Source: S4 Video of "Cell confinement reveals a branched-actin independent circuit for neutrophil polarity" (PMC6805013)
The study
The authors use CRISPR to remove parts of the branched-actin machinery from human neutrophil-like cells (differentiated HL-60) and test how the cells organise protrusions and signalling in different mechanical settings.

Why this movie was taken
It shows wide fields of unconfined cells on fibronectin-coated glass, given uniform chemoattractant (100 nM fMLP) immediately after the 0 s timepoint. Three panels, as labelled: left, ARP2-null (no functional Arp2/3 complex, which nucleates branched actin); middle, wild type; right, WAVE-null (HEM1 knockout, lacking the WAVE complex, an activator of Arp2/3). All express PakPBD-mCitrine, a biosensor that reports where the GTPase Rac is active. Intensity is shown in false colour, apparently from dark purple (low) to yellow and white (high); no colour key is given. Each frame is a single confocal plane in the lower half of the cells, every 10 s, from -60 s to 200 s by the printed clock. Scale bar 20 µm.

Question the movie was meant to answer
How do cell shape and the distribution of Rac activity compare among the three cell types before and after chemoattractant is added?

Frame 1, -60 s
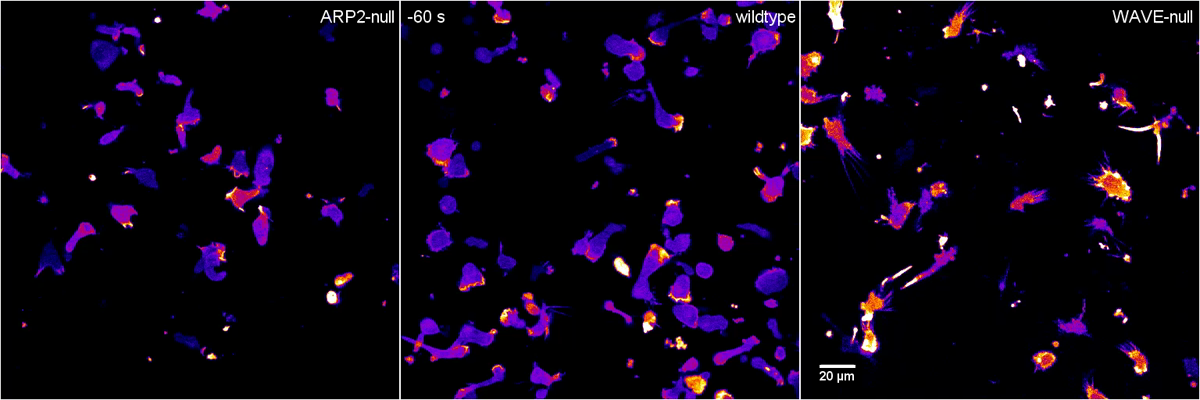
These neutrophil-like cells crawl by building a front. Chemoattractant such as fMLP acts through a G-protein-coupled receptor to activate Rac; Rac-GTP recruits and activates the WAVE complex, WAVE switches on Arp2/3, and Arp2/3 branches actin into a sheet that pushes the membrane. In neutrophils, actin is known to feed back on Rac, both positively and negatively, while myosin contracts the rear. The experiment removes either Arp2/3 or its activator WAVE, then gives every cell uniform fMLP, which has no direction, so any polarity must come from the cell itself.

No fMLP has been added yet, but many wild-type cells are already polarised: PakPBD collects in a broad cap at one end, as in the elongated cell with a wide front and narrower body, so Rac is active there. Others are rounded or elongated with nearly even, mostly cytosolic sensor, probably resting. ARP2-null cells show smaller Rac-active patches at edges or tips, and few broad fronts. WAVE-null cells bristle with thin spikes, probably filopodia-like linear actin bundles, and some extend long, strongly labelled processes. Their sensor is brighter overall, but this could reflect expression or cell thickness in the plane; enrichment within a cell is the safer measure of Rac activity.

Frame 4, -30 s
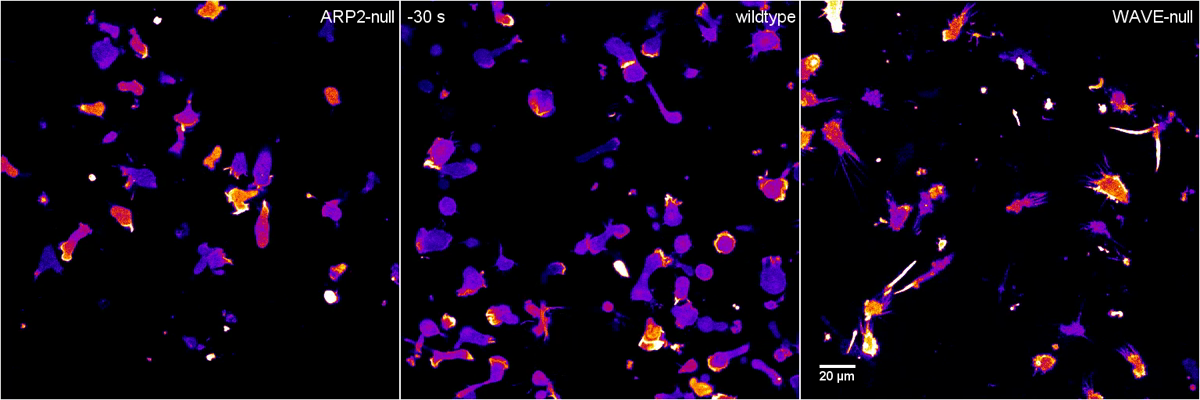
Before any fMLP, wild-type cells keep rebuilding their fronts, showing that the Rac-WAVE-Arp2/3 circuit runs without added attractant. The elongated cell's broad PakPBD cap narrows to a thin rim within 10 s, then becomes a ragged, branched edge at the same end. Its polarity persists while its active zone turns over, as expected if Rac activation and actin-linked inhibition keep competing. Nearby, a bright cell spreads a widening, Rac-rich sheet, and a dim cell advances behind a newly sharpened rim. One rounded cell gains PakPBD around most of its edge, so not every active cell has a single front.

Several ARP2-null cells brighten throughout, mostly by -50 s; a focus shift could contribute, so this need not mean more active Rac. One elongated cell does concentrate sensor at a tip, showing that Rac can localise without Arp2/3. WAVE-null cell bodies barely move, but their processes are not static: one Rac-rich process lengthens from about 22 to 27 µm, and another straightens. Protrusion of a narrow kind therefore continues without WAVE.

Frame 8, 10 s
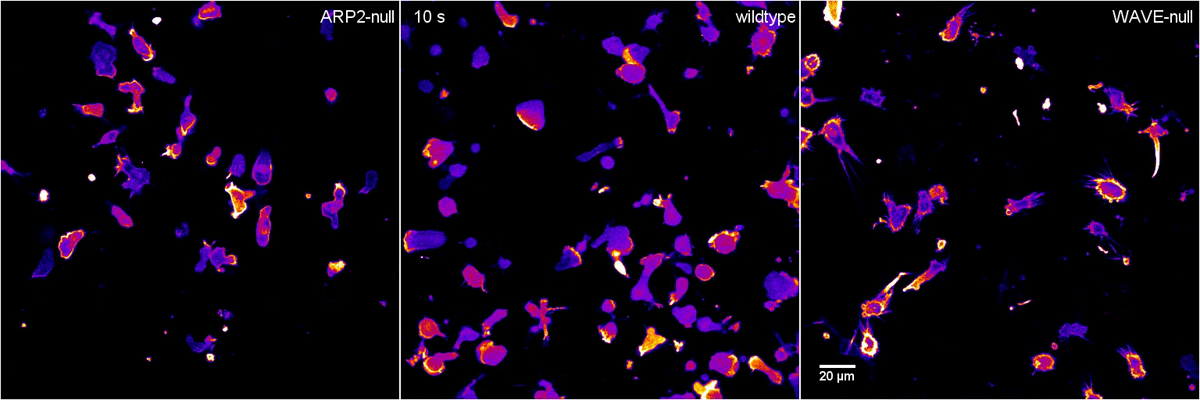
The knockout cells have just sensed fMLP: within one 10 s step, PakPBD shifts from the cytosol to the edge in many ARP2-null and WAVE-null cells. Their interiors dim as their outlines sharpen, often around much of the perimeter. Loss and gain within the same cell argue for sensor recruitment to Rac-GTP at the membrane rather than a focus shift alone. Rac activation by the receptor therefore needs neither WAVE nor Arp2/3. It probably runs through exchange factors such as P-Rex1, which Gβγ and the PI3K product PIP3 activate together (PMC9645260). Most WAVE-null cells keep their spikes and long processes as the signal switches on. One long process had already shrunk before the stimulus, from about 27 µm at -30 s to 12 µm by -10 s, by retracting or by leaving the imaged plane.

Wild-type cells have not yet responded as a population: typical edge enrichment is the same as at 0 s. They go on turning over existing fronts, as they did before the stimulus. One cell lost its ragged protrusion and by -10 s was building a weaker one on another side, while a strongly labelled cell lost most of its bright front.

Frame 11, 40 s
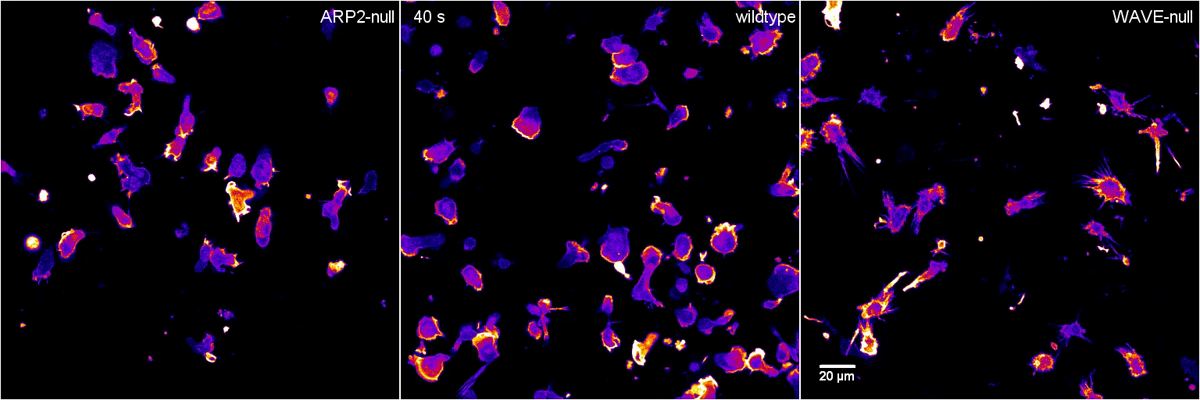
The wild-type population now makes its own collective Rac response, abruptly between 30 and 40 s. Across many cells PakPBD leaves the cytosol and gathers at the edge: interiors dim while a thin rim forms around much of the perimeter in rounded cells, and the dumbbell-shaped cell gains a strong rim around one end. Rac activation has spread beyond the old fronts, as expected when uniform fMLP occupies receptors all over the cell, yet many rims stay stronger on one side. Ragged, sheet-like protrusions there suggest that WAVE and Arp2/3 are already building on the active Rac. The lag behind the knockouts probably reflects later fMLP arrival if the panels were recorded separately; in a companion recording a wild-type cell forms its rim by 20 s.

ARP2-null cells keep rims and bright patches at corners and tips, and have begun to spread: their total outline grows by about 16% from 0 s, and a faint crescent extends past the rim of one elongated cell.

WAVE-null cells keep Rac-rich edges and spikes, and one gains a thin, Rac-rich process beside an older one at 30 s. Sustained Rac activity still fails to produce sheets there.

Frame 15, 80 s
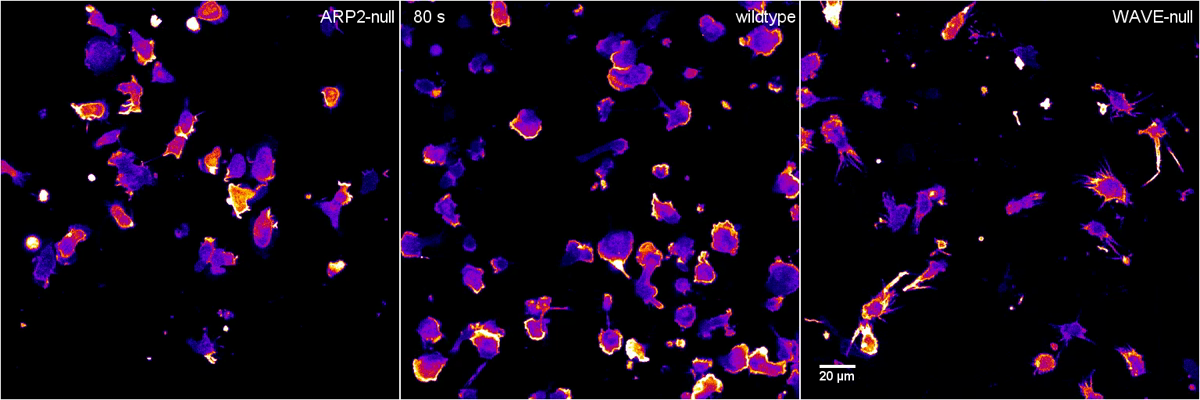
Wild-type cells are now turning the early Rac response into protrusions, and many do so at several sites at once. Their total outline has grown by about 20% since 0 s. One cell with PakPBD along only part of its edge at 40 s has a scalloped Rac-active rim around nearly all of it by 60 s. A cell with a ragged cap spreads ruffles further round its perimeter. The dumbbell-shaped cell broadens its Rac-rich end while a second active bulge grows near its opposite end. Uniform fMLP probably lets new WAVE-Arp2/3 sheets start wherever Rac is active, before competition selects one front. A neighbouring cell loses its continuous rim and keeps only patches, so local Rac activity is also being shut down.

ARP2-null cells spread even more, by about 40% since 0 s, pushing dim skirts past angular, patchily Rac-active body edges. Spreading therefore does not need branched actin here; fibroblasts lacking Arp3 also spread well, using filopodia (PMC7882613).

Edge signal weakens in several WAVE-null cells, perhaps through adaptation, but their spikes persist. One Rac-rich process gains a bent tip about 12 µm long within 10 s, at 70 s. Such a sudden gain is probably an existing tip dropping into the imaged plane, not growth.

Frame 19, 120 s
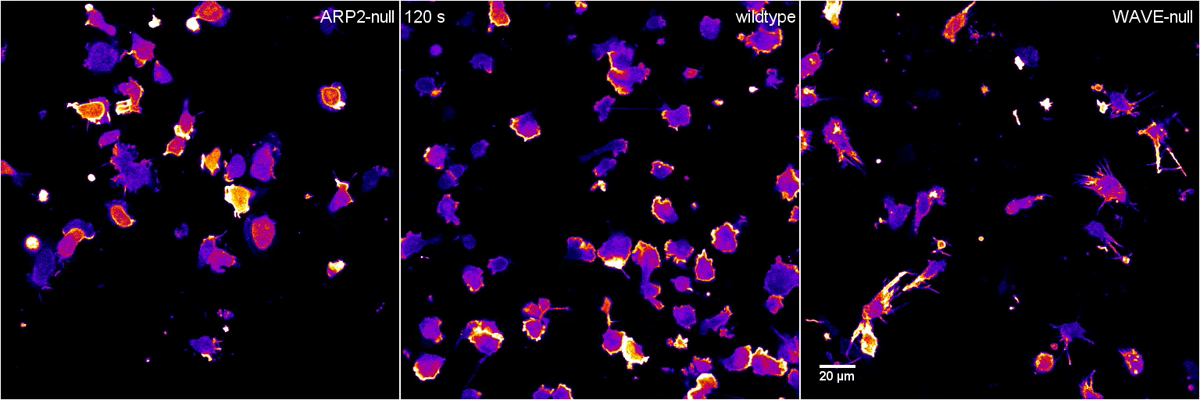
ARP2-null cells keep widening their Arp2/3-independent skirts, reaching about 55% above their 0 s outline, while wild-type spreading has levelled off at about 20%. The oval cell's faint halo widens into a broad apron by 110-120 s. Strong PakPBD outlines often remain at the body boundary or in short ribbons and corners, rather than tracing the skirt. The skirts may be linear-actin fringes or blebs, and they may look dim simply because little of their volume lies in the confocal plane, so low Rac activity there is not established.

Many wild-type cells keep ragged Rac-active edges, often broken into arcs and patches, while others retain nearly complete rims. Local competition may be shaping fronts, but no common single-front state has emerged.

WAVE-null cells lose most of the edge enrichment they gained at 10 s, so Rac signalling at the body edge adapts without WAVE too. Spikes and long processes stay Rac-rich and keep reorganising without forming broad sheets: one cell's long spikes shorten, the bent tip has gone, and a thin bridge links two processes. Bright PakPBD foci also appear inside several of these cells from about 100 s; they may be internal vesicles or folded membrane.

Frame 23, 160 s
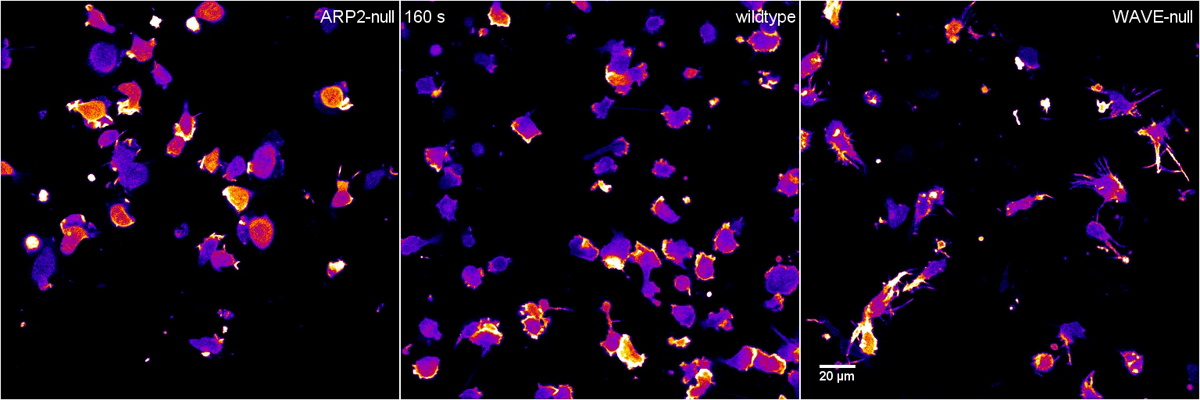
The ARP2-null cells now place active Rac at the far edges of their skirts, which argues against reading those skirts as simply Rac-poor. In the elongated cell with a broad apron, PakPBD weakens along the body boundary while bright patches form at the apron's outer rim from about 140 s. The bean-shaped and large oval cells gain small distal foci by 150-160 s. Skirt edges folding up into the confocal plane could add to this brightening. The population's spreading peaks at about 150 s, some 60% above 0 s. Elsewhere two dim, ragged cells become smoother and rounder, so some Arp2/3-independent protrusions are short-lived, probably because contraction pulls them in.

Many wild-type cells lose their near-complete rims, keeping PakPBD in arcs or one-sided caps, while others stay active at several sites. Their outlines also start to shrink. Adaptation to sustained fMLP and competition between fronts could both trim the response.

WAVE-null body edges are now hardly brighter than interiors, while active Rac stays strong in spikes. One cell extends a fan of them to one side from about 130 s, showing that directional protrusion can occur without a sheet. In several cells the internal PakPBD foci have grown into bright patches.

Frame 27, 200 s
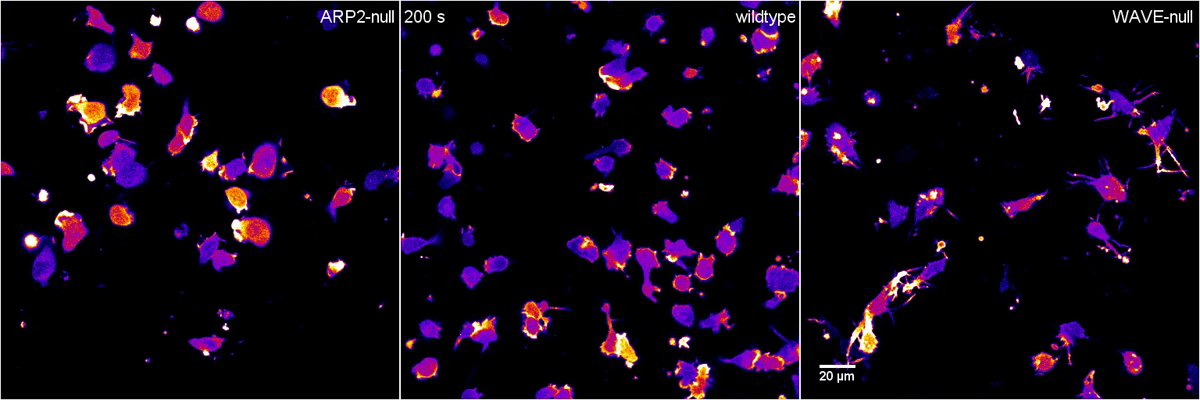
Some ARP2-null cells gather active Rac on one side, but do not hold it in a lasting sheet. In the large oval cell, PakPBD fills in along the outer rim of a dim apron by 180 s, then the rim breaks into lobes and draws in to a compact cap against the body by 200 s. The elongated cell's apron shrinks to a similar cap. Myosin contraction probably crumples protrusions that lack a branched network; folding would also concentrate membrane, so the brightness may overstate Rac activity. The half-moon cell loses its labelled edge and rounds up. In a typical ARP2-null cell the interior is now as bright as the edge, so much of the sensor has probably returned to the cytosol, although the population stays about 45% more spread than at 0 s.

Wild-type rims keep shrinking to arcs and caps, and total outline is back to its 0 s value. The long-tailed cell holds its Rac-rich front opposite its tail, while others stay nearly even or active at several sites, so single-front polarity remains incomplete.

The WAVE-null cell whose spike fan formed late now has fewer spikes and a rounder body, so that protrusion was temporary. Another has kept its fan since before fMLP. Long Rac-rich processes and bright internal patches persist, still without sheets.

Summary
Neutrophils build fronts by coupling receptor signalling through Rac, WAVE and Arp2/3 to branched actin, while contraction restrains the rest of the cell. Wild-type cells ran this circuit before fMLP: from -60 to 0 s, several carried PakPBD-rich fronts that formed, broke up and moved. After uniform fMLP, PakPBD shifted from cytosol to edge by 10 s in many knockout cells but between 30 and 40 s in wild-type cells, a lag that probably reflects when fMLP arrived. Rac activation therefore does not require WAVE or Arp2/3. Wild-type cells converted it into ragged, often multiple protrusions, spreading by about 20% by 70-100 s; by 200 s many had trimmed active Rac to arcs or caps and their total outline was back to its starting value. ARP2-null cells began spreading by 40 s and pushed out thin skirts, peaking about 60% above their 0 s outline at 150 s; several then gathered skirts into compact Rac-rich caps. WAVE-null cells lost most body-edge enrichment by 120 s but kept active Rac in spikes and long processes, without broad sheets.

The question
Before fMLP (-60 s), many wild-type cells have broad Rac-active fronts, ARP2-null cells have smaller patches, and WAVE-null cells are spiky with strongly labelled processes. After it, all three recruit PakPBD to the edge (10-40 s), but shapes diverge: wild-type cells form ragged rims that become arcs or caps (80-200 s), ARP2-null cells form skirts (from 40 s) and some caps (by 200 s), and WAVE-null cells remain spiky. Edge enrichment then declines in all three. The movie answers the question partly: shape differences are clear, Rac differences only relative. Expression varies, there is no colour key, membrane reference or unstimulated control, fMLP arrival may differ between panels, one plane misses thin protrusions, and single-front polarity stays incomplete.

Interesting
1. ARP2-null cells make skirts, and spread more than wild type, whereas WAVE-null cells make spikes. If WAVE acted only through Arp2/3, the two should match. WAVE may also organise linear actin, or Arp2/3 activated another way may shape the spikes; melanoma cells lacking WAVE complex can still build Arp2/3-dependent sheets (PMC9511706). The difference is clear; the cause is a guess. Compare double knockouts, or WAVE-null cells given CK-666, and image WAVE in ARP2-null cells.

2. Some ARP2-null skirts draw in to Rac-rich caps between 160 and 200 s. Myosin may crumple unbranched protrusions, or folded membrane may inflate the signal. I am moderately sure of the collapse, less of the Rac rise. Inhibit myosin with blebbistatin (a photostable form), and image volumes with a membrane marker for ratios.

3. WAVE-null cells keep active Rac in odd places. Some long processes stay PakPBD-rich throughout, though one shrank from about 27 to 12 µm before fMLP, and bright internal patches build up in several cells from about 100 s. The processes may be misplaced fronts or tails; the patches may be vesicles or folded membrane. Both are clear; their identity is not. Image volumes with membrane, myosin and filopodial markers, and track processes against cell movement.

